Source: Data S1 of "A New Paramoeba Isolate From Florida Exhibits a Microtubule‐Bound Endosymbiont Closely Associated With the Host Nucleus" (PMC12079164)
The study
The authors describe a marine amoeba, Paramoeba daytoni, isolated from seaweed and sand at Daytona Beach, Florida, using light microscopy, antibody staining and gene sequences. Like most Paramoeba, it carries inside the cell a eukaryotic symbiont of kinetoplastid origin, the Perkinsela-like organism (PLO). The amoebae were grown in artificial seawater with bacteria as food; a tiny flagellate also persists in the cultures.

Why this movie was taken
To follow the PLO and the host nucleus in living cells, which fixed and stained cells cannot show. It is differential interference contrast (DIC) imaging, in grey, with no fluorescent marker and no treatment. Several different host cells are shown, so the cell and field can change between clips. A white arrow, where present, was added by the authors to point out the PLO. No clock or scale bar is visible in the two frames checked, and the frame interval is not stated; many frames are repeats, so playback speed is not real time.

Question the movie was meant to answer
Where is the PLO relative to the host nucleus over time, and does its position change?

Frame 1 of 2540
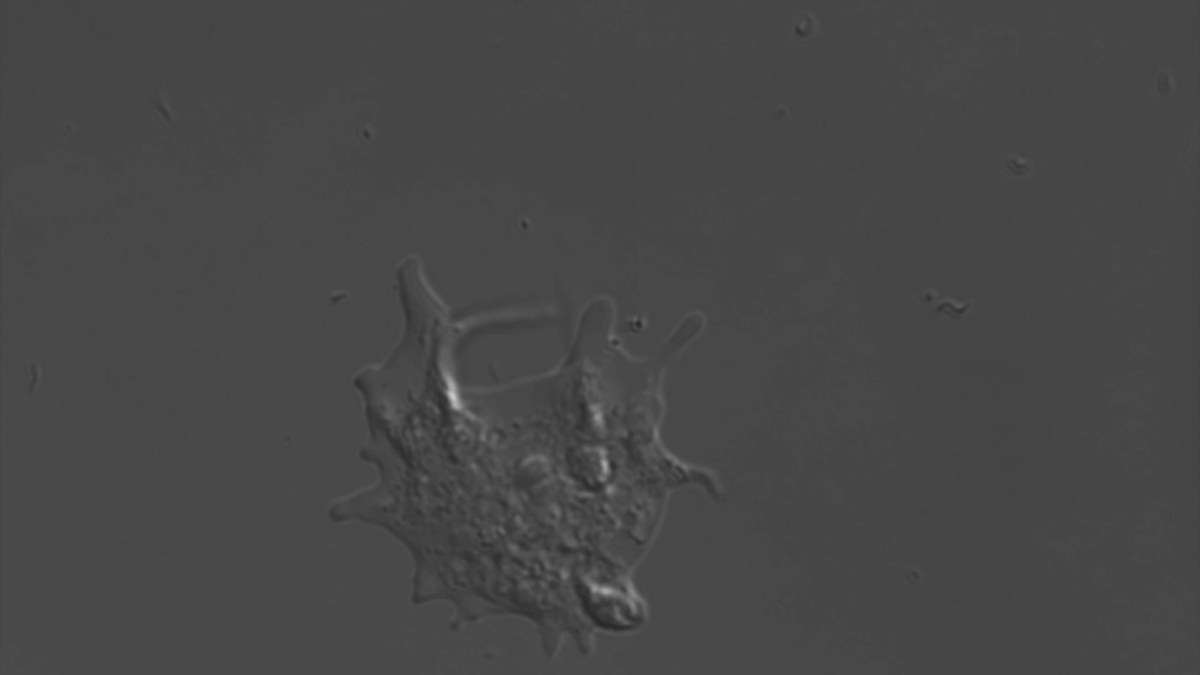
This amoeba is crawling, or poised to crawl, on the substrate, and a second eukaryote lives in its cytoplasm. In amoebae of this kind, actin assembly under the membrane builds a clear, organelle-free hyaloplasm and finger-like dactylopodia, while actomyosin contraction moves the granular cytoplasm behind. Here blunt clear fingers and a thin sheet between them extend from one side, and one long projection is blurred, so it probably rises off the substrate. Organelles and vacuoles crowd the granuloplasm; short, pointed projections on the opposite side probably mark the rear, though one frame cannot prove direction. The thick, refractile mass at that margin may be a food vacuole or bulky waste, since the cell eats bacteria such as the specks nearby.

The PLO, a kinetoplastid relative without a flagellum, has its own nucleus and a large, DNA-rich mitochondrion. In other Paramoeba it usually lies near the host nucleus, and the partners are thought to depend on each other metabolically. The movie asks whether that closeness persists as cytoplasm flows. Two rounded bodies lie side by side near mid-cell, one smooth and low in contrast, the other refractile and granular. They are candidates for nucleus and PLO, but without an arrow I cannot assign either, and a vacuole remains possible.

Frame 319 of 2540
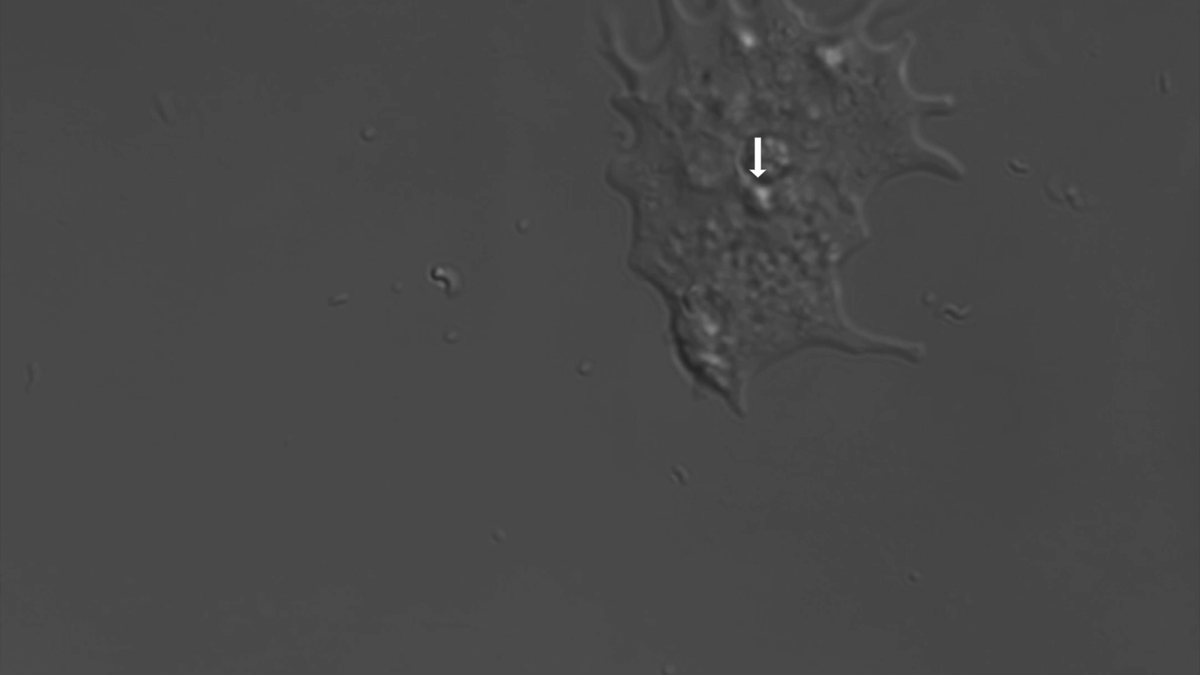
The amoeba is crawling with its clear, finger-bearing front leading, while its rear contracts and is drawn in. It has advanced about a body length past stationary specks. The body narrowed, a rounded rear lobe was pulled in, and the refractile mass was carried at the tail, so the earlier guess about the rear holds. Actin assembly in front and actomyosin contraction behind probably drive this flow.

The authors' arrow identifies the smooth body as the PLO. It starts beside the granular, refractile body, nearly doubles its distance, stays apart for a while, then comes back close and ends up just behind it. Its outline also shifts between round and oval, so it probably tumbles as the cytoplasm shears.

The granular body is a ball of many refractile granules inside a clear, sharply rimmed space, which fits a food vacuole better than a nucleus, so its separation from the PLO and return need not concern the nucleus. A smaller, smooth, round body lies against the PLO in several views, early and midway, and is another candidate for the nucleus or its nucleolus. It is not visible throughout, so the nucleus remains unassigned.

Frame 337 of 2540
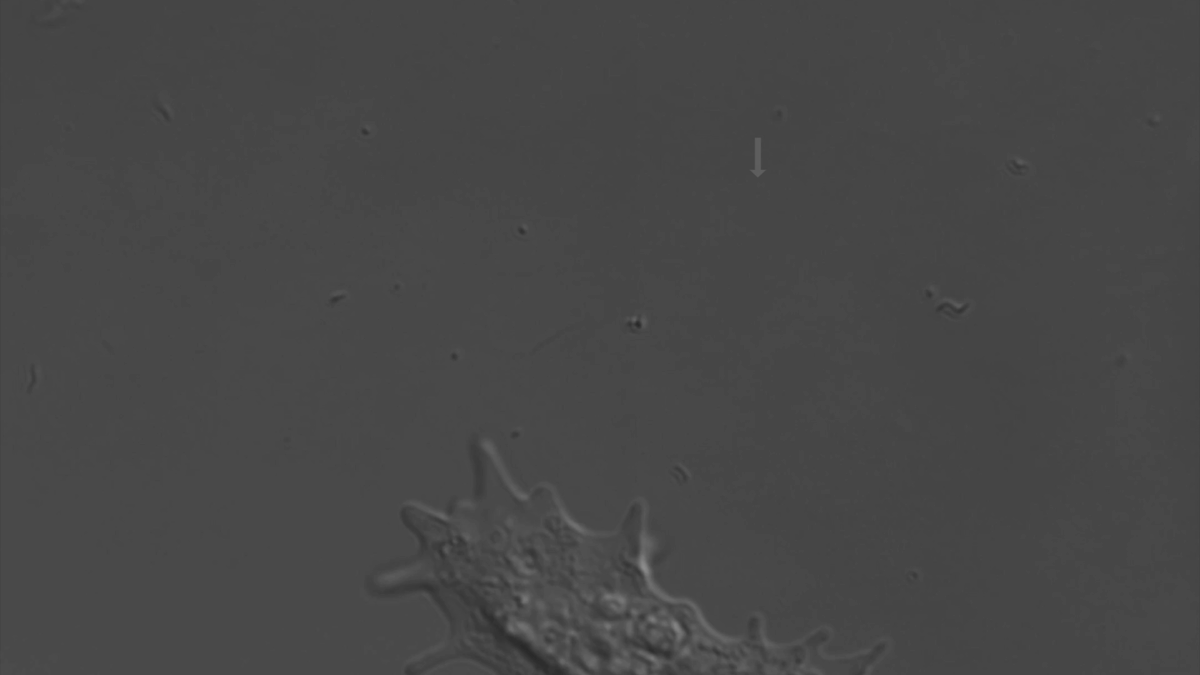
The first amoeba barely changes before its clip ends: the PLO stays just behind the granular body, while the refractile mass at the tail shifts a little, as expected where the rear is contracting. The sequence then jumps to another moment on the same patch of substrate, since several attached specks keep their places. That moment is probably earlier, from before this clip began: a particle the front reached at the start lies untouched in its original place, and a curved body left on the substrate during the crawl is absent. The amoeba partly in view is therefore probably the same cell on its way in, and the jump in position is not locomotion. The fading arrow is left over and marks no PLO here.

This amoeba extends several blunt, clear dactylopodia, probably actin-supported, from a narrow granuloplasm. Two rounded bodies lie close together inside it: a larger one with structured contents, perhaps the same granule-filled body, and a smaller, refractile one. Neither can be assigned as nucleus or PLO from so brief a view. A tiny body trailing a fine thread nearby may be the culture's flagellate.

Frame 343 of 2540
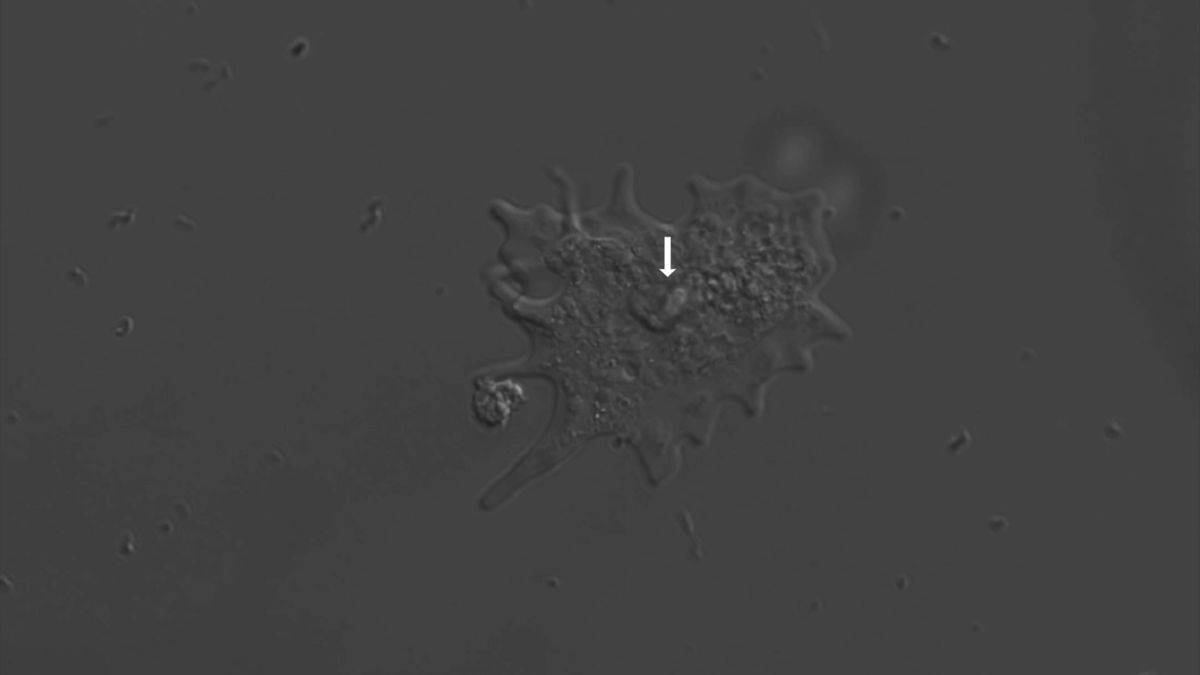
The movie now shows an amoeba in a different field, since none of the attached specks match, so the change in shape and place is not locomotion. The brief view before it was too short to show which way that amoeba was heading or which of its round bodies was the nucleus.

This amoeba is spread flat, with clear dactylopodia around most of its margin and one much longer than the rest. No single front dominates, so it is probably between directed moves, with actin-driven extension in several places. A curved clear fold at one margin encloses a gap, perhaps a forming food cup or just two meeting projections. The refractile clump beside a thin extension may be bacteria, debris or expelled waste.

The arrow marks the PLO, apparently a pale, elongated body lying against a larger, rounded one near mid-cell. If the larger body is the host nucleus, which is plausible but unproven, the partners start this clip in contact or nearly so. The amoeba has not yet visibly moved.

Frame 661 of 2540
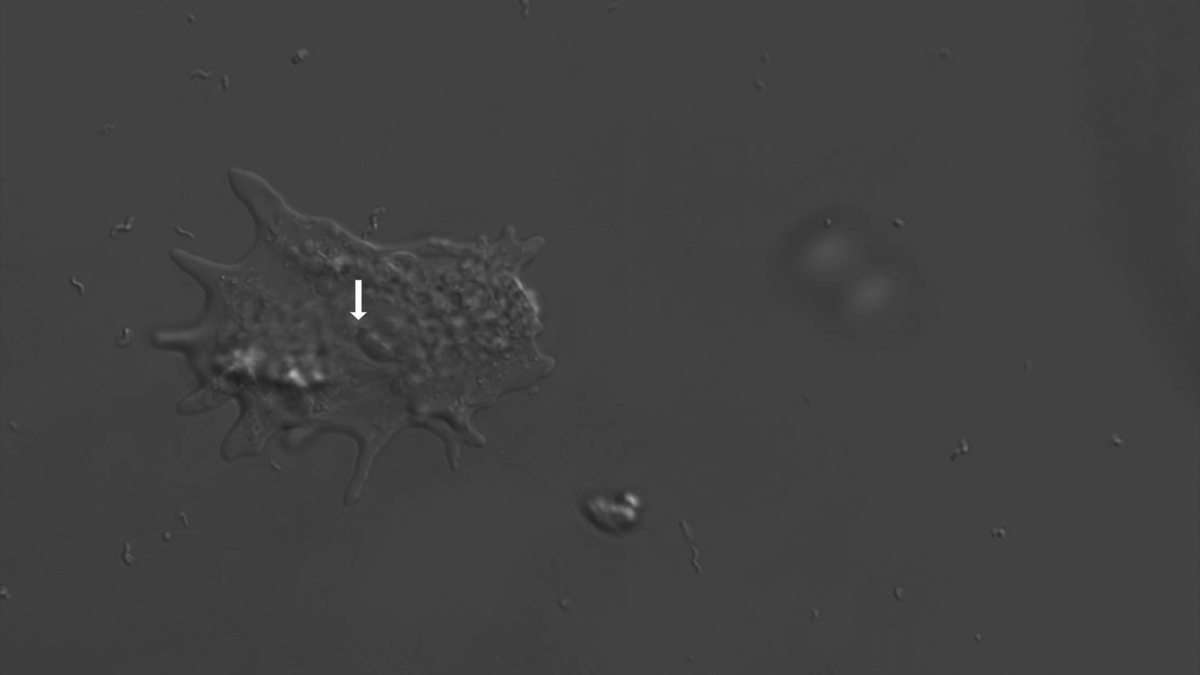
The amoeba has settled on a direction and crawled nearly a body length, with a front of clear dactylopodia now established. Its long early dactylopodium did not become the front but was withdrawn as others grew, so these projections probably act as short-lived probes. The front advanced first while the rear lagged; the rear then pulled in quickly, suggesting that adhesions let go under actomyosin contraction. The curved fold opened into separate projections, so a food cup now looks unlikely. The refractile clump stuck to a thin projection, was stretched and dragged, then was left behind, apparently uneaten.

The PLO, at times faintly cross-banded, kept pace near mid-cell while its oval outline changed orientation repeatedly. A smooth, pale, round body about as wide as the PLO, probably the nucleolus of a nucleus too pale to outline, travelled with it. The PLO seems to swing to this body's leading side at first, then stays against it, with centres less than one PLO length apart, for much of the first half. A refractile thickening then hides both; once it clears, a similar smooth body again lies against the PLO. The partners therefore appear to be carried together, though the hidden stretch is not continuous contact.

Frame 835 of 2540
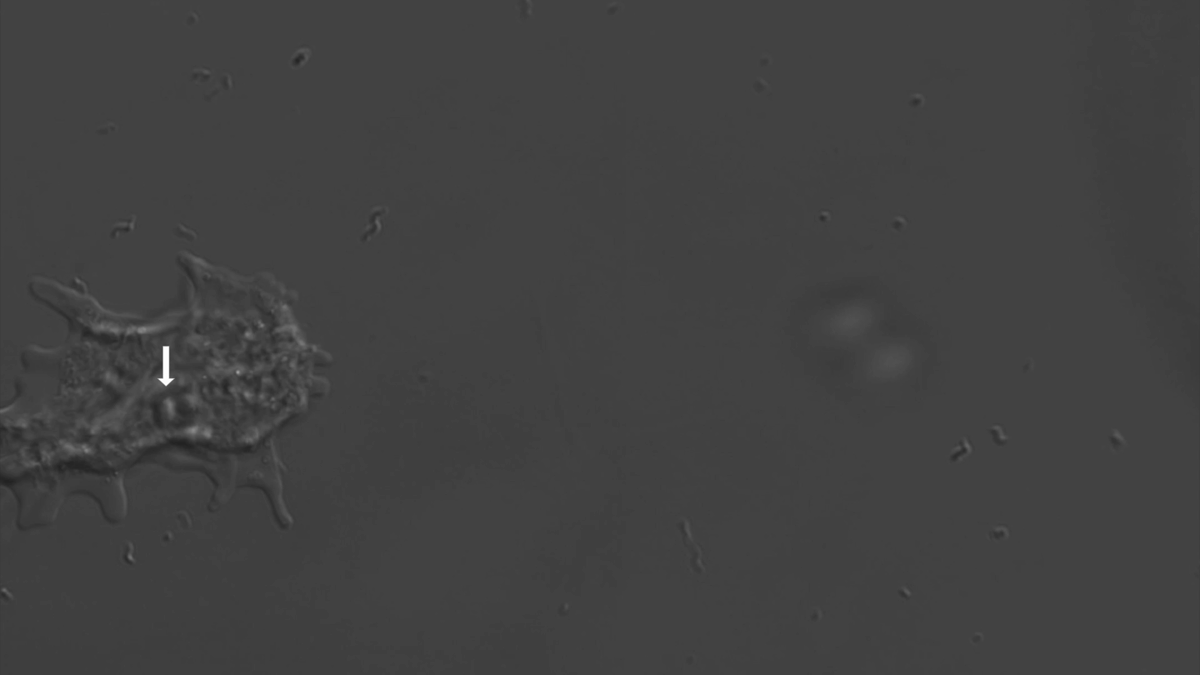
The amoeba keeps crawling in the same direction, and its front has now left the field. The rear first held its place while tapering, then retracted; the whole rear margin has moved forward about half a body length. Two side dactylopodia stayed nearly fixed beside stationary specks as the body passed them, so they end up flanking the rear. They are probably adhered and giving the cell traction. Oblique ridges in the body may be membrane folds under that tension. The detached clump drifted off, confirming it was not eaten.

The PLO travelled with the cytoplasm but not as a fixed cargo: it first moved ahead faster than the rear, beside the refractile thickening, then the retracting rear closed the gap. Its outline went from elongated to rounder and back to oval, supporting tumbling, before granules blurred it. Now it has a rounded body pressed against it, possibly the nucleus. A smaller smooth body seen just ahead of it midway could equally have been the nucleus or a vacuole, so continuous contact remains unproven.

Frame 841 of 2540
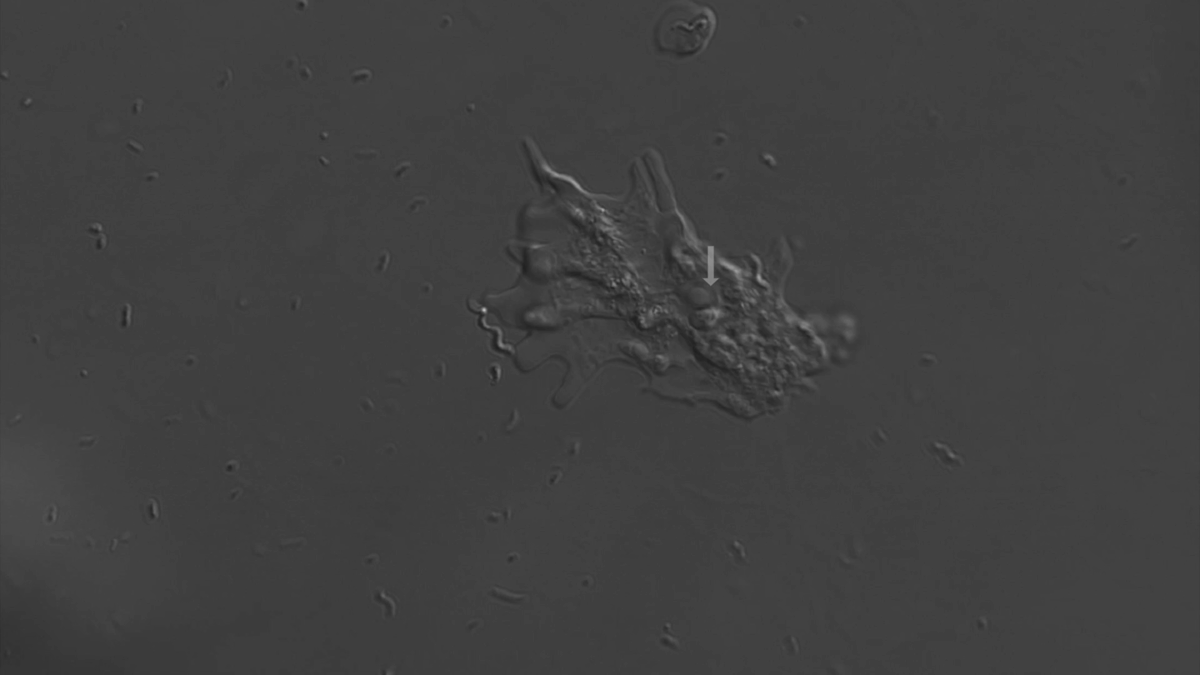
The movie now shows an amoeba in a new field, since none of the attached bacteria match, so the change in place and shape is not locomotion; the previous clip ended with its nucleus still unassigned.

This amoeba looks strongly polarized. A broad clear hyaloplasm fans into several dactylopodia on one side, while most of the granuloplasm is bunched at the other, where blurred, rounded lobes probably lift off the substrate. That layout suggests an actin-driven front and a contracting rear, though only movement will confirm it. Thick ridges run through the clear zone, perhaps membrane folds or raised cytoplasm. A wavy thread, probably a bacterial filament, touches a front projection; contact alone does not show feeding.

The newly appearing arrow marks the PLO near the front of the packed granuloplasm. A smooth rounded body and a more refractile one lie together at its tip. They could be the PLO and host nucleus in contact, but which is which, or whether one is a vacuole, is not yet clear.

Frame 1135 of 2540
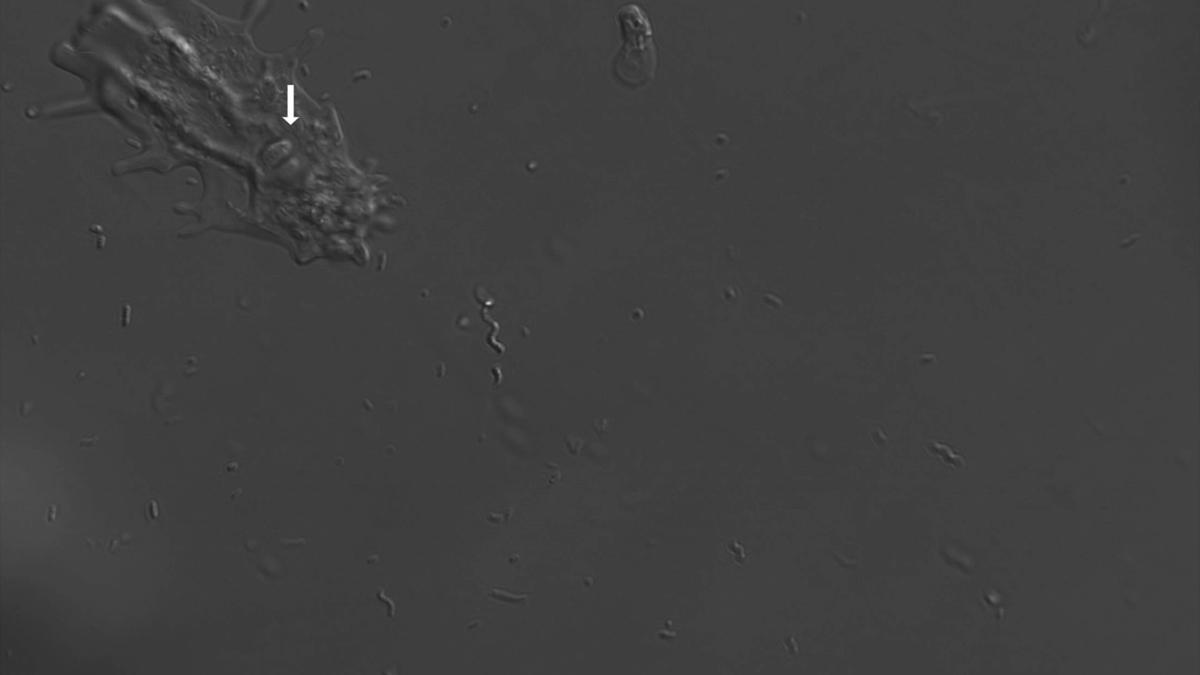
The amoeba has crawled a little over a body length with its clear, dactylopodia-bearing hyaloplasm leading, which confirms the polarity guessed earlier. The lifted rear lobes were pulled in first; after that, front and rear advanced at a similar pace, so protrusion and retraction look better coupled here than in the previous clip's cell. The leading edge briefly blurred, probably rising off the substrate, before new fingers spread and the path turned. Flank dactylopodia stayed fixed as the body passed; one thinned to a remnant at the rear before vanishing, as expected of a temporary adhesion. The wavy bacterium was swung round as the cell went by, then left uneaten.

The PLO, the more refractile of the two bodies first seen under the arrow, kept its place just ahead of the packed rear granuloplasm while its oval outline turned. The smooth, rounded body, probably the nucleolus within a pale nucleus, lay against its front side for about the first third, became hard to see under the ridges, and by the end lies against its rear side. If it is the same body, the PLO changed from the trailing to the leading side of the nucleus, yet the two are side by side whenever both are clear. The switch itself and contact during it are not resolved.

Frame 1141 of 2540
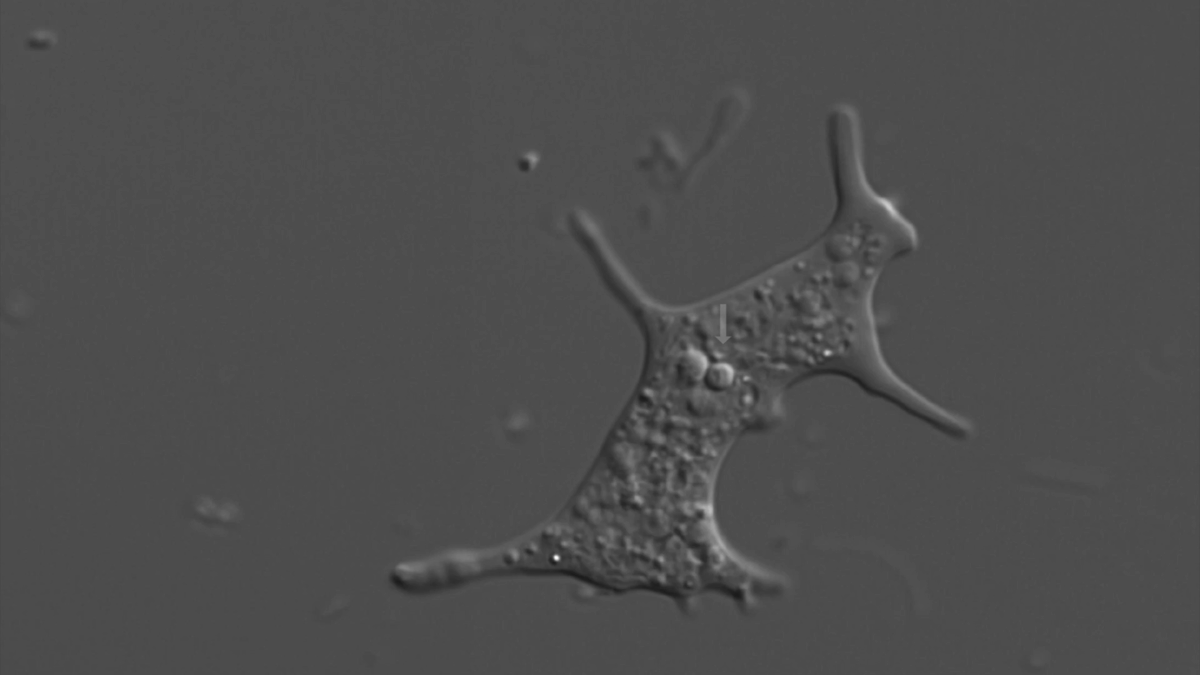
The movie now shows an amoeba in a new field with different attached specks, so its shape and place are not the result of locomotion; the previous clip ended without showing lasting PLO-nucleus contact.

This amoeba seems pulled in several directions. Its margins curve inward between long, clear dactylopodia, as expected if cortical actomyosin tension draws the membrane taut between adhered points. Granuloplasm fills nearly the whole body and even enters the base of one projection, leaving only a small clear cap at the opposite end. That cap may become a front, and the short, stubby projections at the other end may mark the rear, but no direction is shown yet.

The arrow, just fading in, marks the PLO as a small, round body with a faint inner contour, possibly internal structure. It touches a larger, smooth, refractile body, with a paler rounded one just beside the pair. Either could be the host nucleus; no clear nucleolus settles it, and a vacuole remains possible.

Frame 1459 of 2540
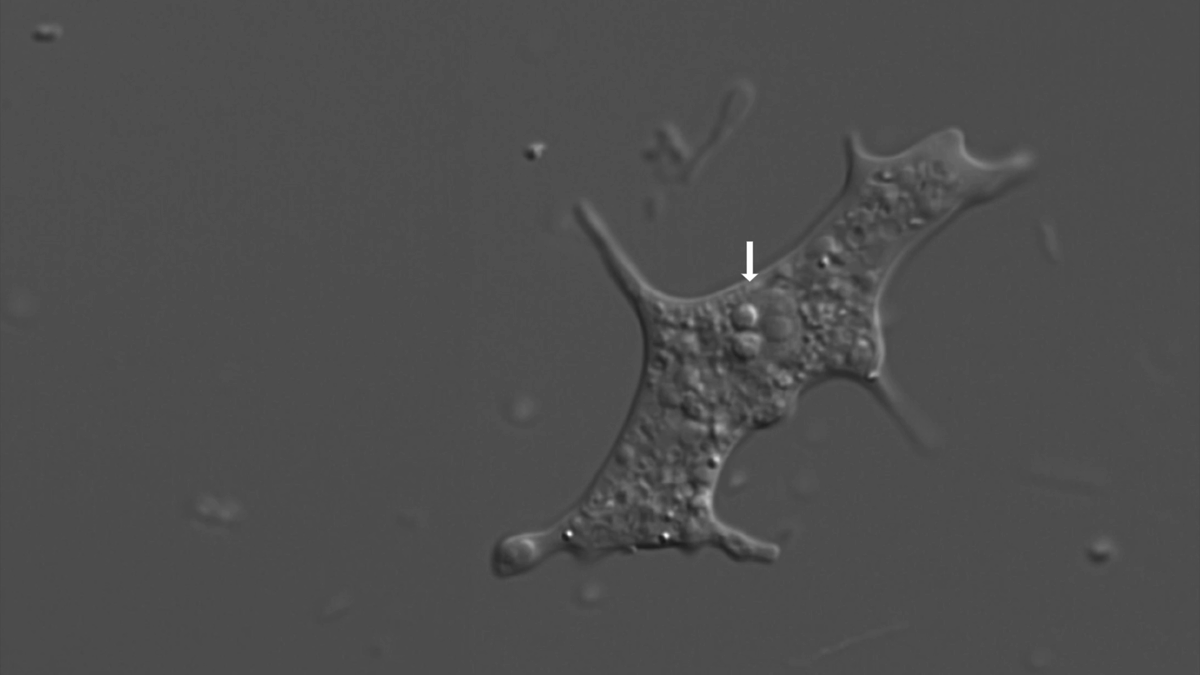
The amoeba resolves its many-sided pull by making the small clear cap its front, as suspected. Little moves at first; then clear hyaloplasm extends there, blurred as if lifting off the substrate, and granuloplasm follows into it. The neighbouring dactylopodium shortens to a stub beside new fingers. Only late does the long rear projection pull in, to a knob, while another long one holds its place. Protrusion thus precedes retraction, consistent with actin assembly in front and actomyosin contraction once adhesions weaken.

The arrowed PLO and its larger refractile companion stay side by side and never swap identity: the arrow briefly lies over the companion midway, then returns to the smaller body, so it was the marking that moved. The companion shows faint cross-bands like those of the PLO in an earlier clip, which makes a second PLO more likely than a vacuole.

The pale, round body beside them now sits inside a large pale oval, resembling a nucleolus in a vesicular nucleus. Late in this stretch the pair and the nucleolus turn together through about a quarter turn, keeping the same arrangement and a spacing of about one PLO diameter. Their place in the cell thus changes while the partners stay together. This suggests a linked group, though I cannot tell whether the nucleus itself turns or the pair rolls along its smooth edge.

